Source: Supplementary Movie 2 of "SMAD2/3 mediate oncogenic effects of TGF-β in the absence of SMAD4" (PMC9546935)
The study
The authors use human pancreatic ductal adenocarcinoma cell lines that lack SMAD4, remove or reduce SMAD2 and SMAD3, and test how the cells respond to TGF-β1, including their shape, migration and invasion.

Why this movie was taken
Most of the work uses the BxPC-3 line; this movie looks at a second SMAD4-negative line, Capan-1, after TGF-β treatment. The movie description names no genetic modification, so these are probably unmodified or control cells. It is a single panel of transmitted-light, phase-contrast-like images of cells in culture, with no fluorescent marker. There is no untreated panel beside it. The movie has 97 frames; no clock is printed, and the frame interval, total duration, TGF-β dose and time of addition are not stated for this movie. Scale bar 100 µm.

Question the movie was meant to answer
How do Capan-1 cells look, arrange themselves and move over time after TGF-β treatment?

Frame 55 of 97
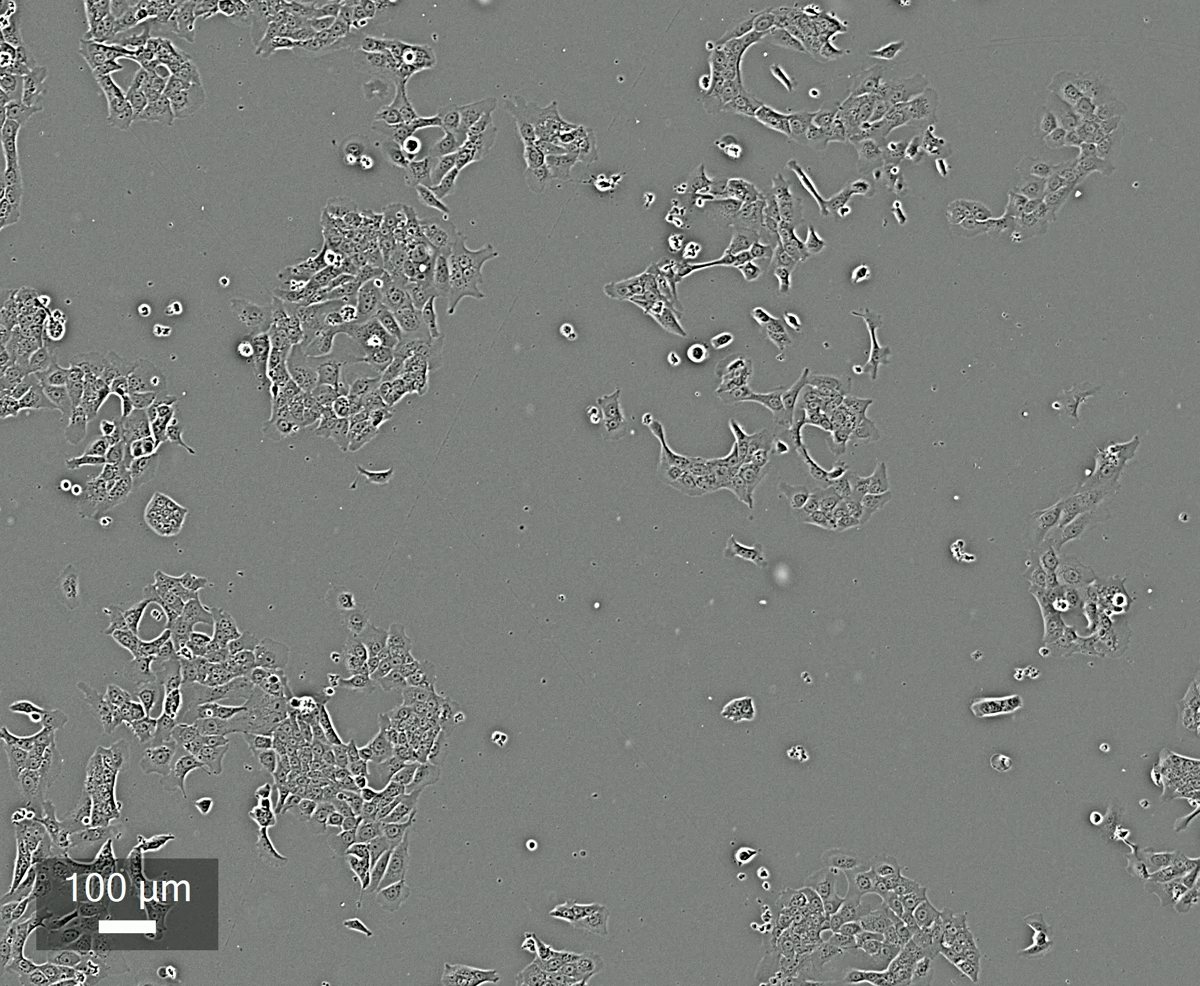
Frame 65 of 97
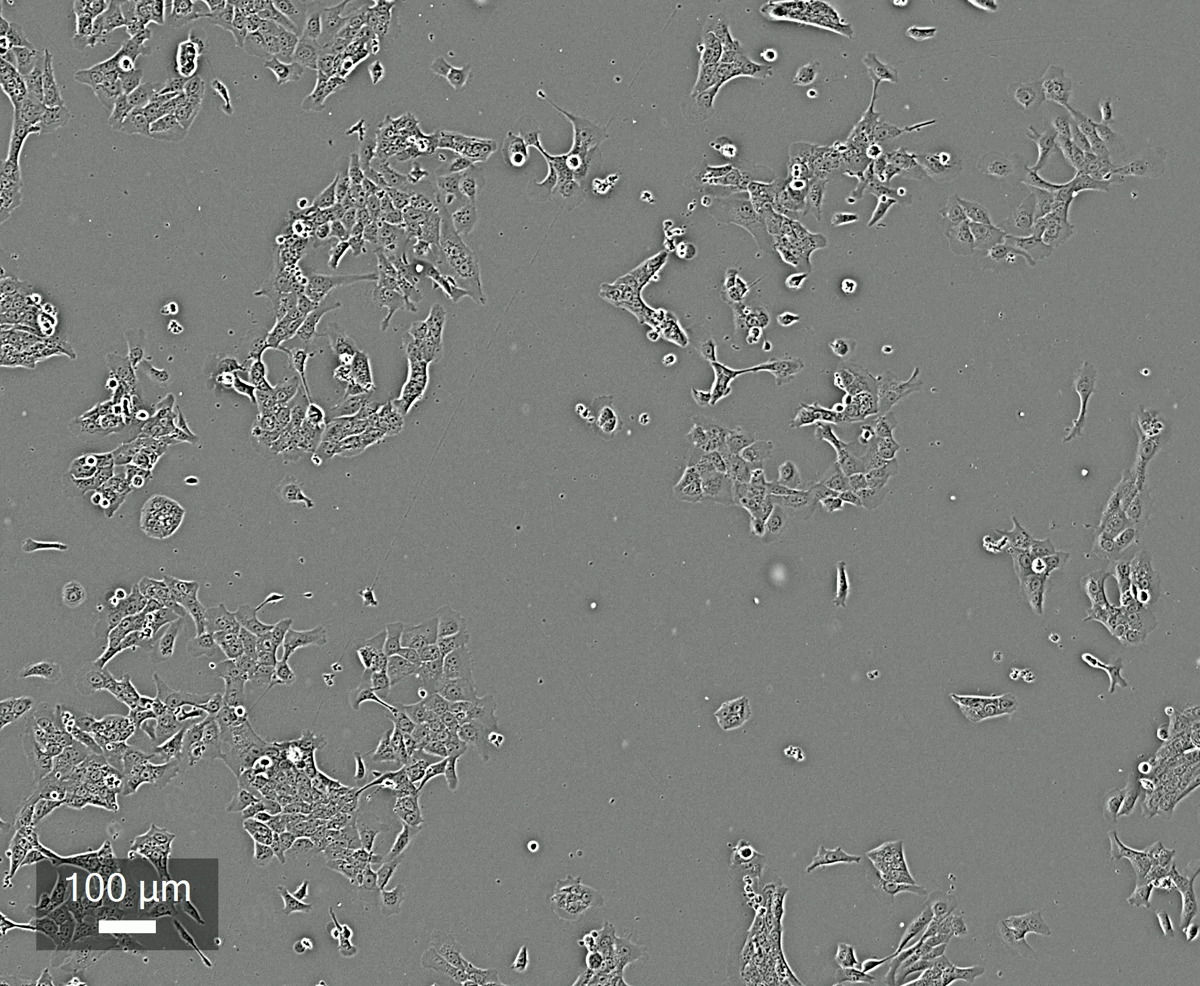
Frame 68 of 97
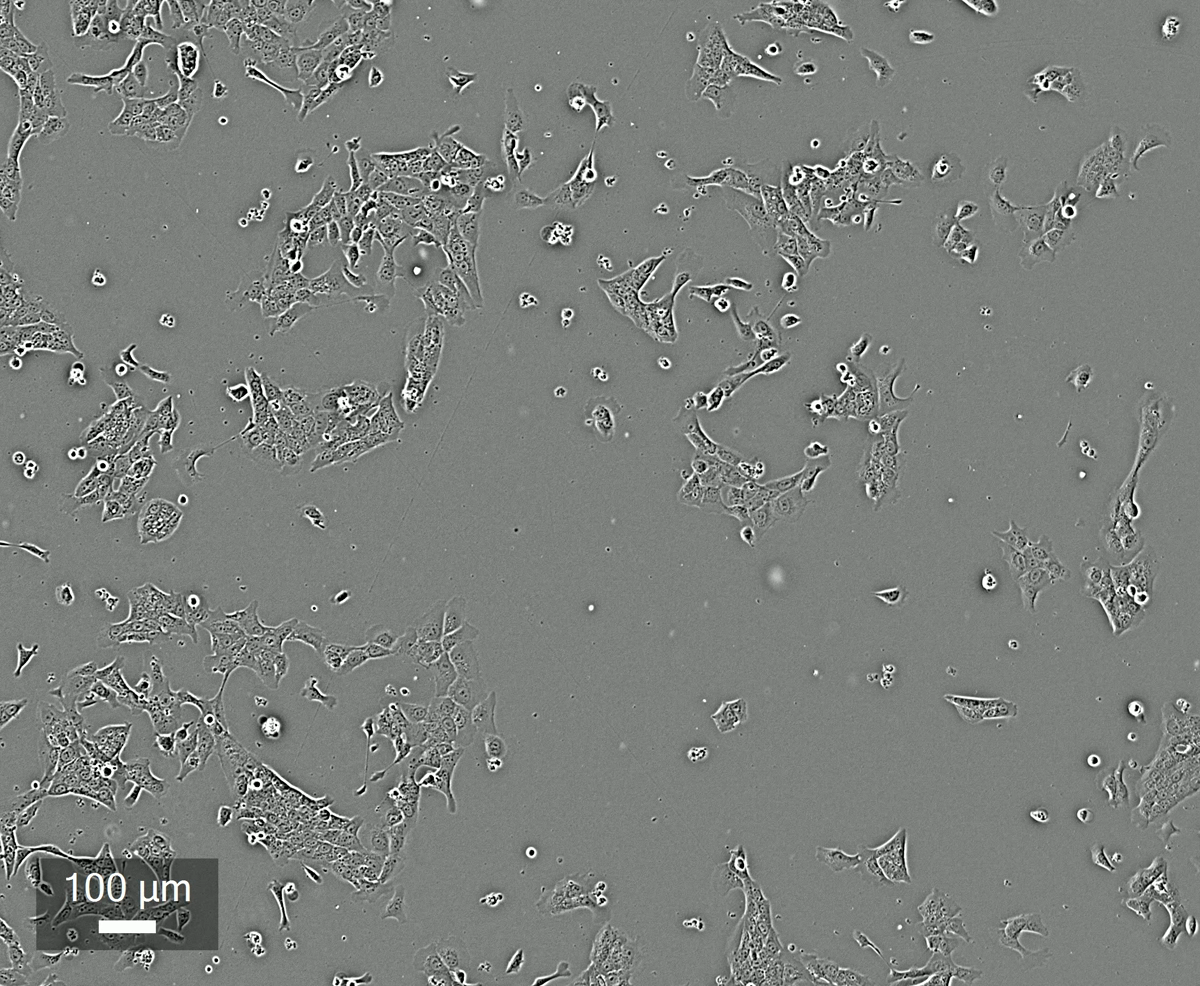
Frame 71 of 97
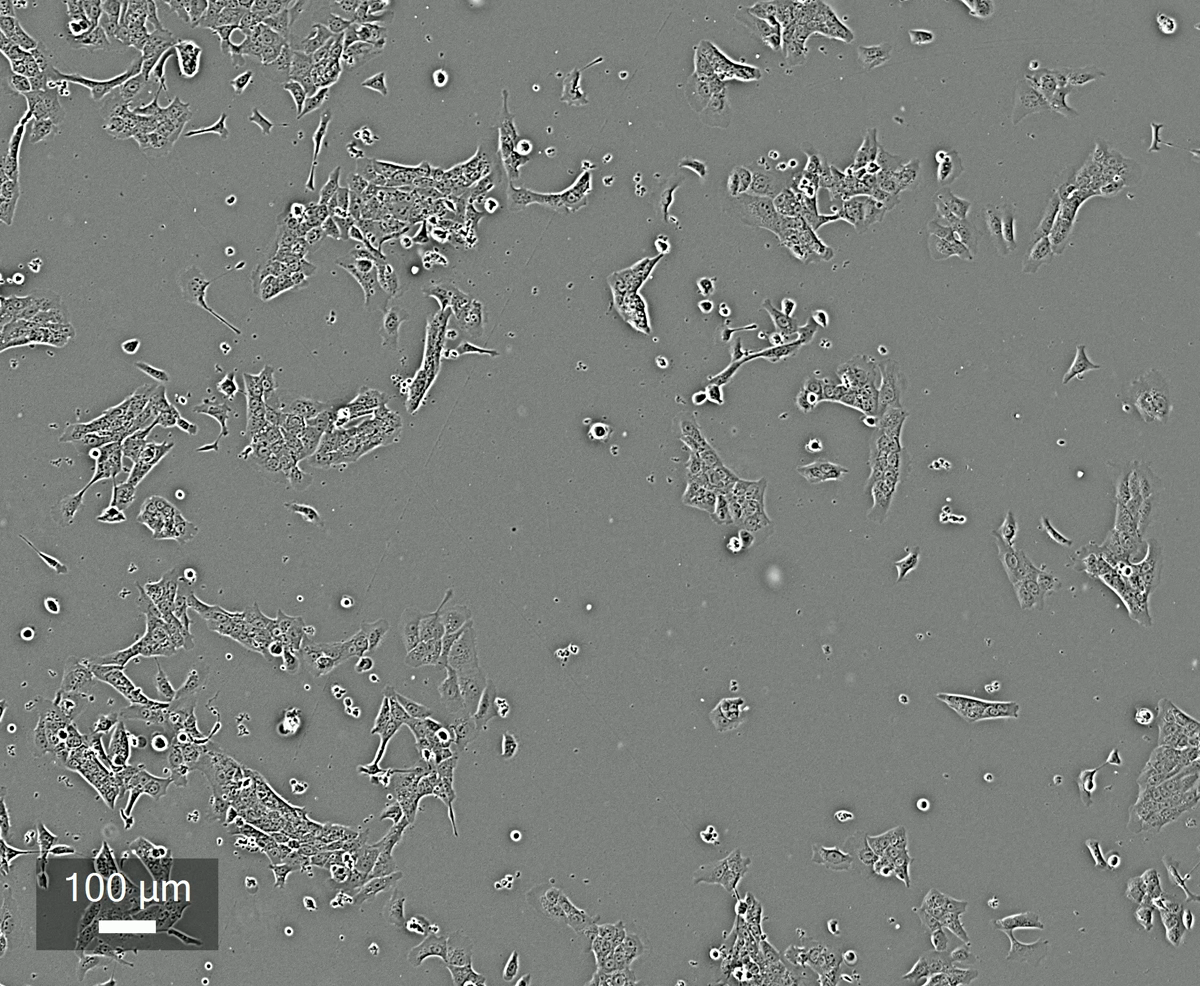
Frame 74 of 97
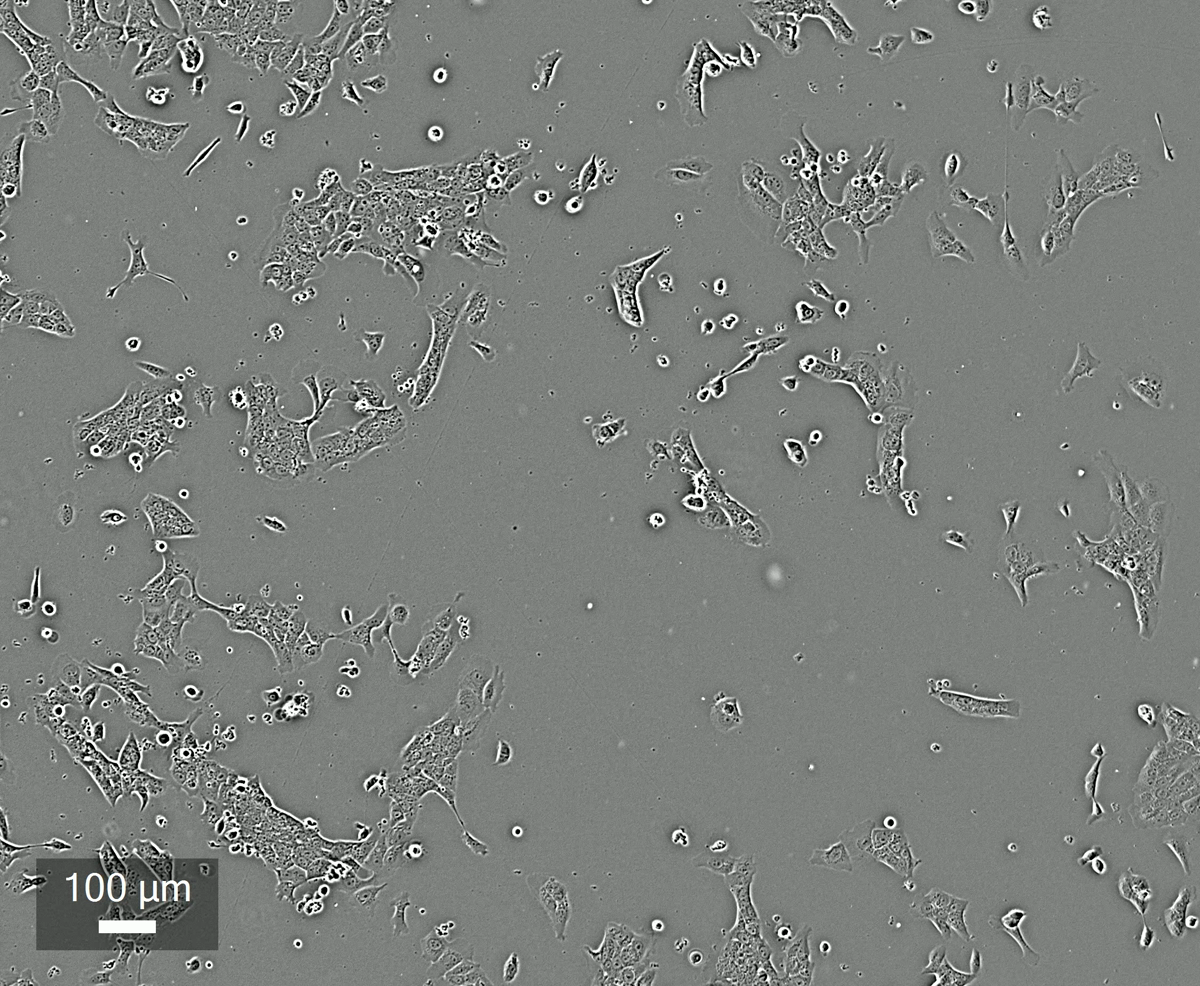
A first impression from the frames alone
A long-lived refractile clump stays near one place while cell groups let go of it and a different group picks it up. Frames: what appears to be the same clump sits at the edge of the dense lower-left sheet (53-66), is left almost alone on open substrate (68-72), becomes the end of a neighbouring column (about 77), and remains at the tip of a triangular group to the end. It moves modestly between 66 and 80 and then stays almost fixed while the attached group changes shape. Inference: a strongly substrate-attached clump of rounded or dying cells may pin tissue, concentrate stress at a neck and act as an anchor for recaptured groups. This differs from simple junction weakness, because local anchoring would determine where sheets break. Identity across frames is not proven by a marker.

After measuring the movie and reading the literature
A loose cell clump, not shown to anchor
One bright, probably dead clump in a pancreatic cancer cell culture arrives from elsewhere, sits on a cell sheet, is left on bare plastic, moves again and ends at the tip of another group, so it behaves like a loose object and nothing measured shows that it holds tissue or sets where sheets break.

The test the first reader's idea most needs, whether sheets tear or reattach near such clumps more than by chance, has no valid result here. My tear test missed a tear that is plain to see, and reattachment was not tested. What follows rests on the path of one clump.

In this movie of Capan-1 pancreatic cancer cells after TGF-β, a bright granular clump sits on the lower-left sheet, is left on open plastic, and ends at the tip of another group. That sequence is real, and the clump can be followed through all 46 frames from 52 to 97. It does not stay in place, however. It shifts about 87 µm with the sheet, 52 µm in the frame when the sheet lets go, and 87 µm more on bare plastic; only from about frame 81 is it nearly still.

Traced back, it does not belong to this sheet. It begins at the bottom centre as the rounded, non-spreading partner of another cell and crosses about 670 µm in frames 45-52, in steps of up to 250 µm, before reaching the sheet. Identity across those jumps is likely, not proven.

What moves it? I first thought that cells carried it, and single cells do touch it. But cell cover around it does not predict its next step (77 transitions). From frame 45 its steps do follow how much other isolated objects across the field move (correlation 0.44, above every time-shifted control), although from frame 52 alone the link is weak (0.27, p = 0.07). About half of such objects are still at 81-97, when the clump is still too. Movement of the medium would fit, but it was not measured, and the objects include live cells.

Some results lean the other way. Tissue loss near the clump was raised at 66-76, which is one withdrawal, and slightly at 76-96 (P 0.06). The clump lies at the edge of the tear seen at 52, though that tear was centred away from the clump's earlier position and slits preceded its arrival. The last group narrows to a neck ending at the clump. Late tethering remains possible.

The best account is a loose, weakly sticky aggregate, probably dead. Death and adhesion are inferred. The paper does not discuss it. The nearest work I opened shows amoebae picking up, losing and re-collecting particles (PMC6364505). Left over is one anecdote in one movie; the BxPC-3 movie has similar debris but no documented release and re-capture.

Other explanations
1. Anchor that sets where sheets break, for the whole sequence (about 5%). The needed test, more tearing near the clump than elsewhere, has no valid result: my ring test missed the visible tear used as positive control (0.010 vs 0.056), so its nulls count for little. Its values, near vs random nearby edge: 49-53, 0.045 vs 0.044, P 0.44; 53-66, 0.065 vs 0.060, P 0.36; 66-76, 0.242 vs 0.093, 0 of 1000 null draws as high; 76-96, 0.145 vs 0.102, P 0.06. The last two go toward the anchor, though 66-76 is one withdrawal counted over ten frames plus passing debris. A loss map without exclusion gave mean percentile at the clump 0.57, 0.82 and 0.49 for 50-66, 66-76 and 76-97. Twelve other bright tracks: 0.074 vs 0.075, above null in 4 of 12. The 51-52 tear peaked at (365,712), about 50 px from where the clump was at 51; loss at the clump was the 33rd percentile, but the clump sits at that tear's edge at 52. Slits were present at 47-48, before the clump arrived. Excess reattachment near clumps was not tested. Strongest against: the clump's arrival and its motion when bare.
2. Late tether only, after 81 (about 12%, not excluded). For: stillness and neck. Against: about half of other isolated objects are equally still then.
3. Cell-carried cargo as the main cause of motion (possible part of the main account; not shown, see contact test).
4. Different clumps replacing each other: about 5% for 52-97, about 15% for the 48-52 jumps.
5. Drift, splice or focus artefact (about 2%). Frames 67 and 73 have lower contrast, but surroundings continue.

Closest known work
PMC6364505 (opened, passages read) is nearest: crawling Dictyostelium attach to particles non-specifically, carry them off in 24 of 44 contacts, lose them, and later cells pick them up; particles not touched stay still. Same: a passive object met, dropped and met again. Differs: amoebae and artificial particles; and here cell carriage is not shown, since contact did not predict motion.
PMC13522565 (opened, passages read), citing Hoijman et al. 2021 (not opened): epithelial arms push and disperse apoptotic cells in zebrafish. Same: dead cells displaced among epithelial cells. Differs: embryo, measured pushing.
PMC3167843 (abstract only): epithelial sheets under tension retract when contact is broken, an ordinary cause of withdrawal.
Left as new: only one anecdote in Capan-1; no new mechanism.

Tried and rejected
Nearest-peak tracking before frame 52 jumped to small debris; replaced by listing all bright peaks and checking by eye. First tear test was contaminated by the clump's own footprint; the repeat with exclusion failed its positive control. Whole-frame registration gave sub-pixel scatter of no use for drift. Distance to tissue returned the exclusion radius almost everywhere and was dropped. The contact test did not support my earlier view that cells carry the clump, and I narrowed the claim. A check returned nothing and was rerun.

